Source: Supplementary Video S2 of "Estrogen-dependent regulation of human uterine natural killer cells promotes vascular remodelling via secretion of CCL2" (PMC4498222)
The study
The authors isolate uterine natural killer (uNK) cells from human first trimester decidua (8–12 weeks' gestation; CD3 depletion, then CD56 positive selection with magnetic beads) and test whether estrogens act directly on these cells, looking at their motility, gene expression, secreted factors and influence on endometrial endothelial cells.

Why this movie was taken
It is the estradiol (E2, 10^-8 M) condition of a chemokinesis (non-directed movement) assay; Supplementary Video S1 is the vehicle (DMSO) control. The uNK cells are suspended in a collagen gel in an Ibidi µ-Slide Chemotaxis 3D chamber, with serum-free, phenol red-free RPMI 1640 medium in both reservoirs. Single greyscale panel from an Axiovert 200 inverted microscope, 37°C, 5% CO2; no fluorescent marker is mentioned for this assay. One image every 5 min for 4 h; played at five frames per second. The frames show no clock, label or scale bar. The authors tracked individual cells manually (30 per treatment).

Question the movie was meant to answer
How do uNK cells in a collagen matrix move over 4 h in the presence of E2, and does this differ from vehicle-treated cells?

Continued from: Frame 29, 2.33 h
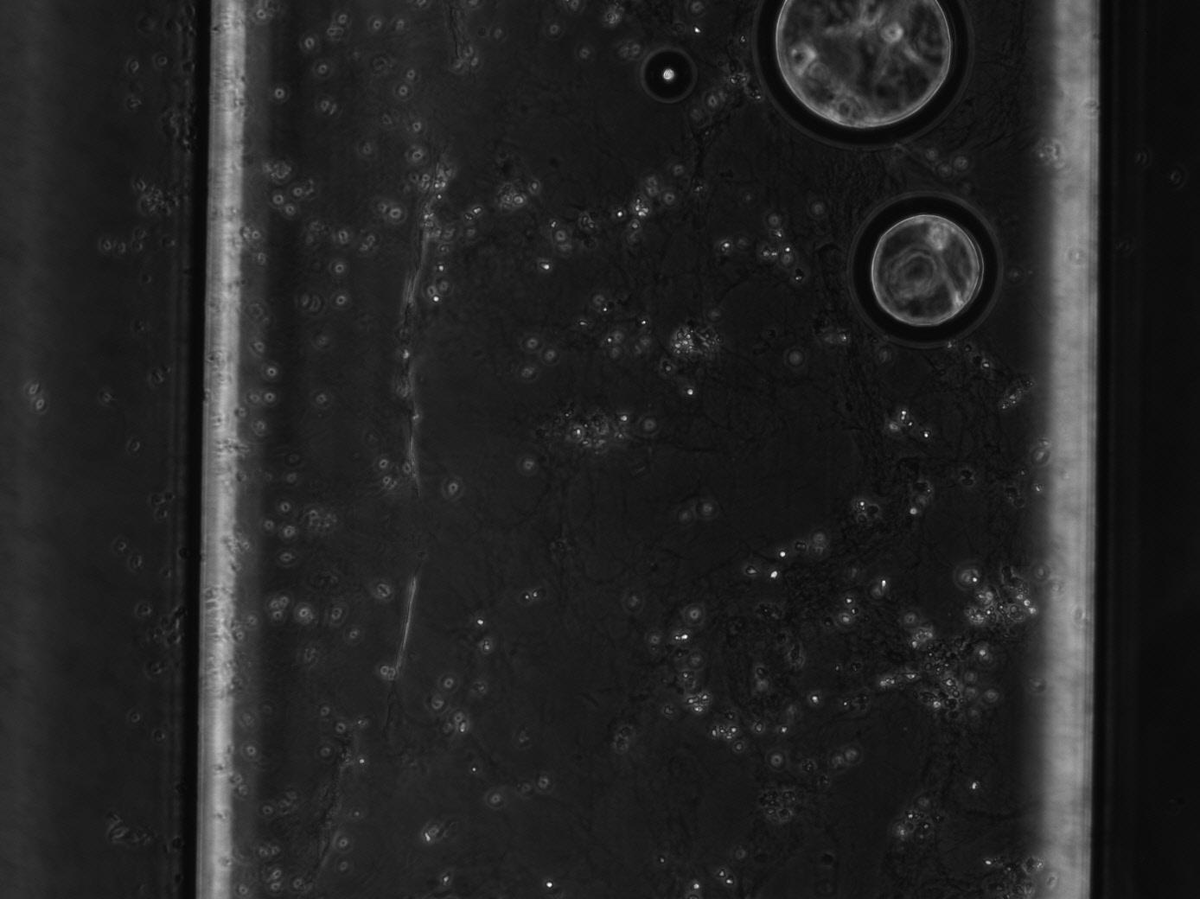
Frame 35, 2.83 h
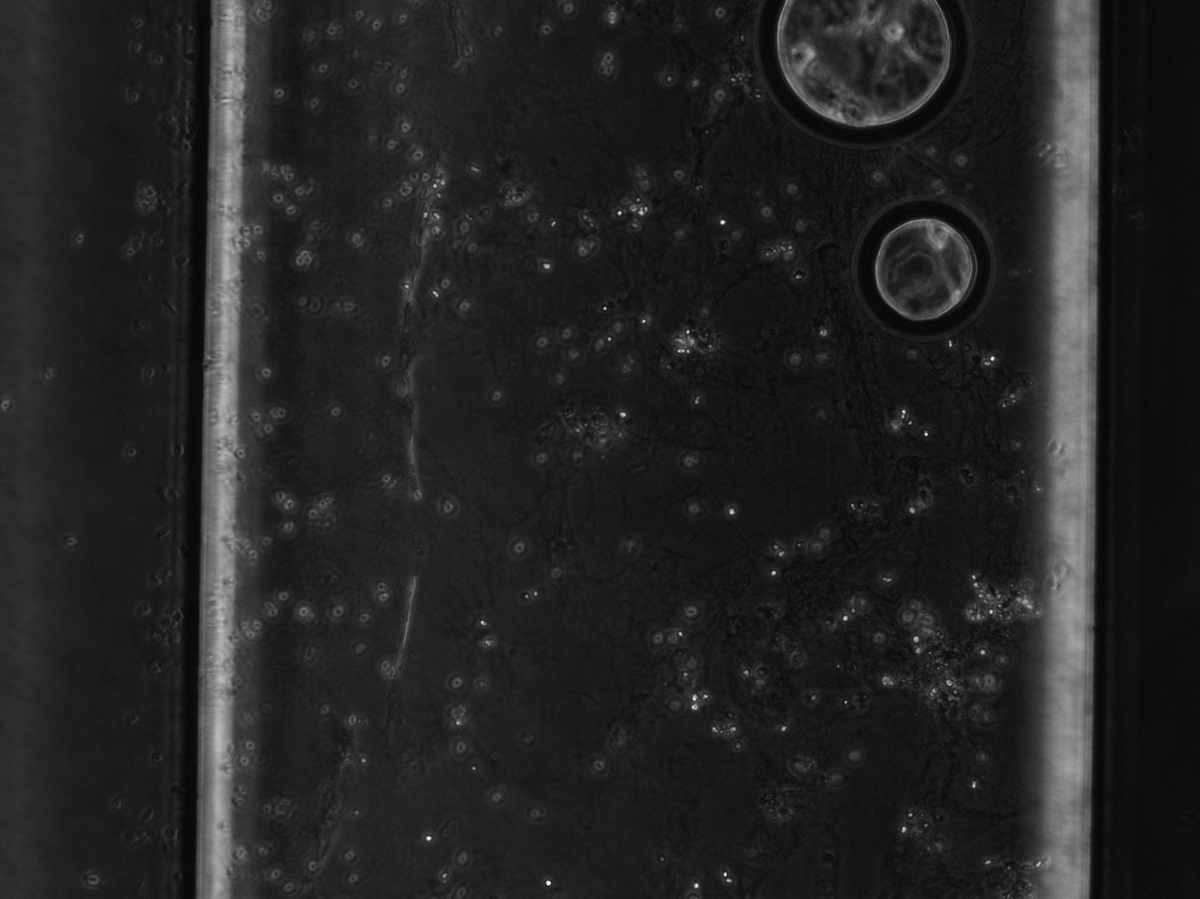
The uNK cells remain motile close to three hours in, and a stalled cell can start again. The cell that paused beside the elongated mid-channel clump moves off in small steps, mostly by 2.75 h, ending about three diameters from where it was. The clump and the nearby long-isolated cell barely shift, so this is probably crawling rather than gel drift. It corrects any impression that its stall marked loss of motility: pauses seem part of the normal cycle, probably while the cell repolarises or probes for a gap between fibres.

Below it, a bright cell seems to leave a group and cross open gel, although its identity between frames is uncertain. Near the medium bubble, a solitary cell stays put while a bright cell appears beside it and later becomes a ring, again suggesting a change in focus or shape.

The smallest bubble has vanished, as expected if it was dissolving air. Cells still share no common direction, and any estradiol effect awaits comparison with vehicle tracks.

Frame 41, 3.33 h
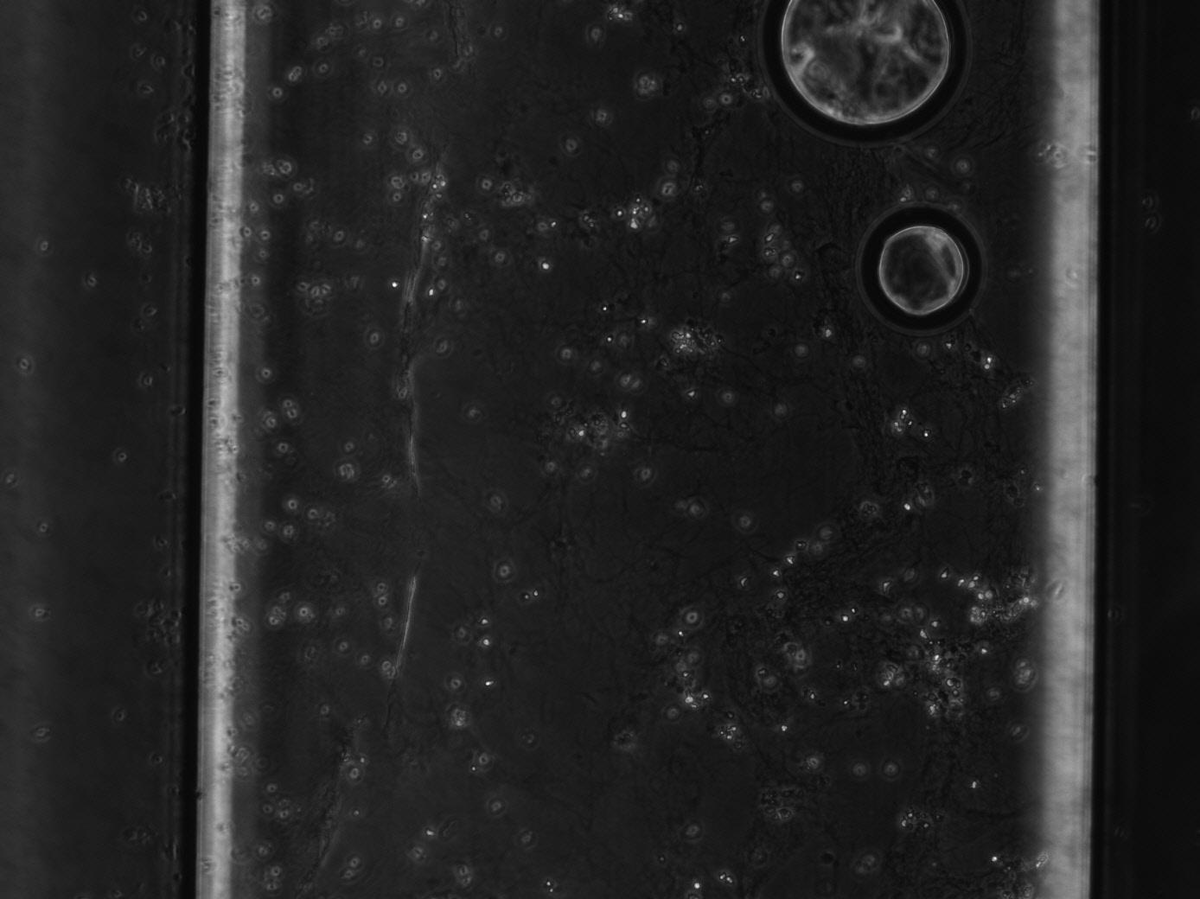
The uNK cells are still motile after three hours, in the same pattern of short runs and long pauses. Near the medium bubble, a close pair separates: one cell holds its place while its neighbour has moved about two diameters away by roughly 3.1 h, then almost stops. The nearby clumps and the long strand barely move, so crawling explains the parting better than gel drift. That one cell runs while its neighbour stays suggests motility is set largely cell by cell, perhaps by transient polarity or local gaps between collagen fibres.

Below the large bubble, a compact trio gradually opens into a loose, elongated group, more evidence for weak contacts. In open mid-channel, a bright speck gives way within five minutes to a soft ring close by, which then persists with only small shifts. This is probably one living cell changing depth or rounding, though identity is uncertain.

No shared direction or sustained slowdown is obvious. Sustained movement alone does not show an estradiol effect.

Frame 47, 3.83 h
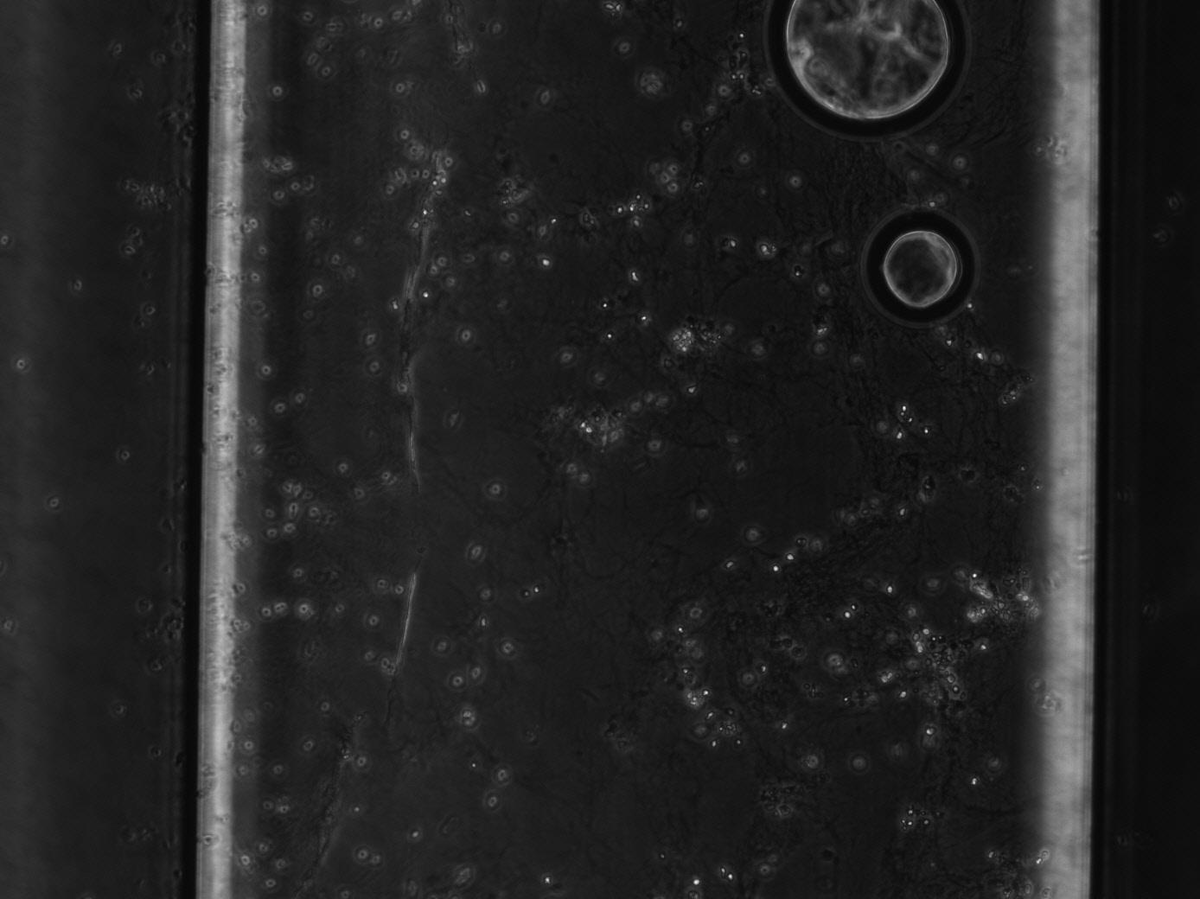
The uNK cells are still searching locally near the end of the assay, and open gel near the mid-channel clump shows how brief encounters can be. Two ring-like cells below and between the clump and the medium bubble start about four diameters apart at 3.33 h, and a third crosses the same patch by 3.58 h. By 3.67 h two rings lie side by side, at 3.75 h they are almost in contact, and at 3.83 h they are about two diameters apart. Which two of the three met cannot be settled at five-minute sampling. Two cells just below them and the nearby clump shift far less, so these cells are probably crawling. The brief meeting fits chance collision with weak adhesion better than a stable junction, though attraction cannot be excluded.

Beside the medium bubble, a column of close cells breaks into separate, widely spaced cells by about 3.58 h. A short row takes shape at the end of the elongated clump, while more cells gather near the wall beside the strand. Cells still share no common direction, so the behaviour remains chemokinetic, and its estradiol dependence rests on the vehicle tracks.

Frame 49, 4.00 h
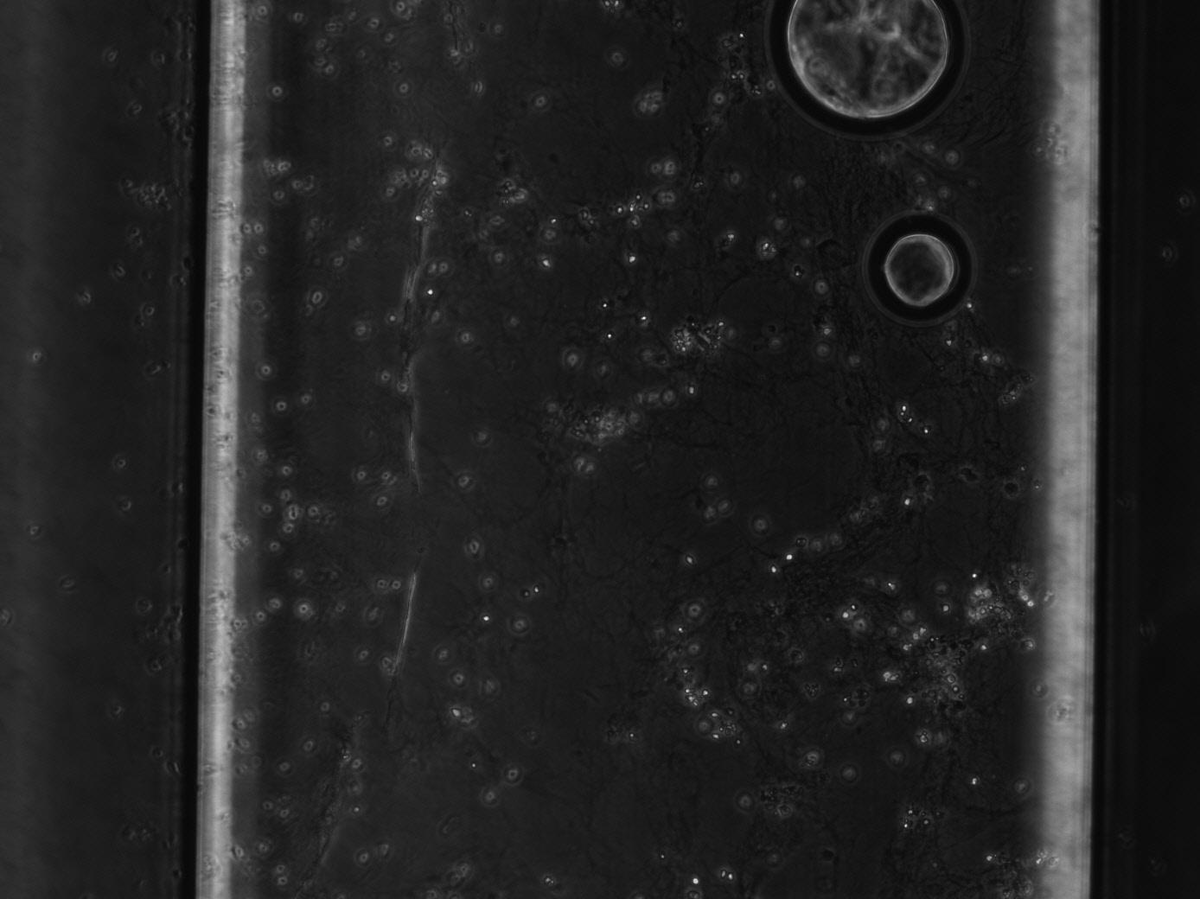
The uNK cells are still motile at 4 h, with no general slowdown, and the latest encounter in open gel goes on: the two ring-like cells that had moved about two diameters apart draw close again by 3.92 h and move the same way, each by about two diameters in that step and one to two in the next. By 4.00 h, one lies almost against a third cell that hardly moved, while its companion sits about two diameters behind. A shared path through the collagen or weak adhesion could explain this, as could one cell following another; five-minute sampling cannot separate these.

Direction otherwise stays individual. Between the strand and the elongated clump, one cell moves away from the strand by about a diameter in each of the last two steps, while another crawls toward it at a similar pace. The strand holds still, so drift is unlikely, and such opposite paths a few diameters apart argue against any shared steering cue.

Over 4 h the cells show intermittent, undirected migration with reversible contacts: among well-separated cells, steps longer than one diameter make up about 8% in the first hour and 10% in the last, and steps in opposite directions cancel on average. Whether estradiol raises, lowers or leaves that motility unchanged can be judged only against the vehicle tracks.

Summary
Uterine NK cells in collagen move as individuals, probably by amoeboid crawling: a cortex that briefly polarises, a squeeze between fibres, then a pause. Some already crawl by 0.17 h, the fastest covering one to two cell diameters per five minutes, while many neighbours hardly move. Contacts are reversible. One group compacts by 0.33 h and loosens by 0.83 h; another tightens near 2.1 h and spreads again by 2.33 h. Stalled cells can restart: one crawls up to a mid-channel clump by 1.83 h, leaves it around 2.0 h, stops, and moves off by 2.75 h. Between 3.67 and 4.00 h two cells approach, separate slightly, then travel together. The strand and large clumps hold position, so gel drift does not explain these movements. By 4.00 h more single cells occupy the open mid-channel than at 0.33 h. Motility does not decline: among well-separated cells, about 8–10% of five-minute steps exceed one diameter in every hour. Protrusions, actin and estrogen receptor activity are not resolved, so the mechanism is inferred from other lymphocytes.

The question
The movie answers this partly. With E2 present, uNK cells show intermittent migration for 4 h with no net direction, as expected for chemokinesis. The early steps (0.17–0.33 h), the runs between 1.4 and 1.8 h, the restart by 2.83 h and the movements up to 4.00 h support this. Cells differ greatly, from about four diameters in ten minutes to almost none in hours.

In the paired vehicle movie, uNK cells also crawl from the first frames, pause and restart, so motility itself does not depend on added E2. A rough automated comparison of well-separated cells finds longer steps somewhat more often with E2: about 9% against 6% exceed one diameter, and about 12% against 4% among the most isolated cells. This leans toward E2 increasing movement. It is weak evidence, since there is one field per condition, the E2 field is at least twice as crowded, and five-minute sampling and movement in depth blur identities. Later work from another set of uNK cells found that membrane-restricted E2 raised velocity and accumulated distance, whereas an ERβ-selective agonist did not (PMC7105323), which would suit a membrane receptor such as ER46. Manual tracks across several donors must decide.

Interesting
1. Cells appear to disperse into open gel, visible from 0.33 to 2.83 and 4.00 h. This could mean that weak adhesion lets cells spread by random crawling. I am only moderately sure: the cell seen leaving the mid-channel clump had first arrived from open gel, and depth changes could add visible cells. Three-dimensional imaging with a nuclear dye, with and without LFA-1 blockade, would test it.

2. Motile and nearly stationary cells lie side by side. They could be distinct uNK subsets, cells in different phases of a run-and-pause cycle, or cells facing different pore sizes; some may be dead. Brightness does not sort them, since some bright specks crawl and others never move. I am confident of the variation but not its cause. Faster imaging with a viability dye, subset markers and labelled collagen would separate these, and would show whether E2 changes the fraction moving, the speed or the pause length.

3. Two cells slid along the strand near 0.6–0.8 h, but one then stepped off by about two diameters and returned by 1.33 h; two others moved together by 3.92 h. Weak contact guidance or following is possible, but confidence is low with so few cases. Aligned versus random collagen, at low and high cell density, would test it.

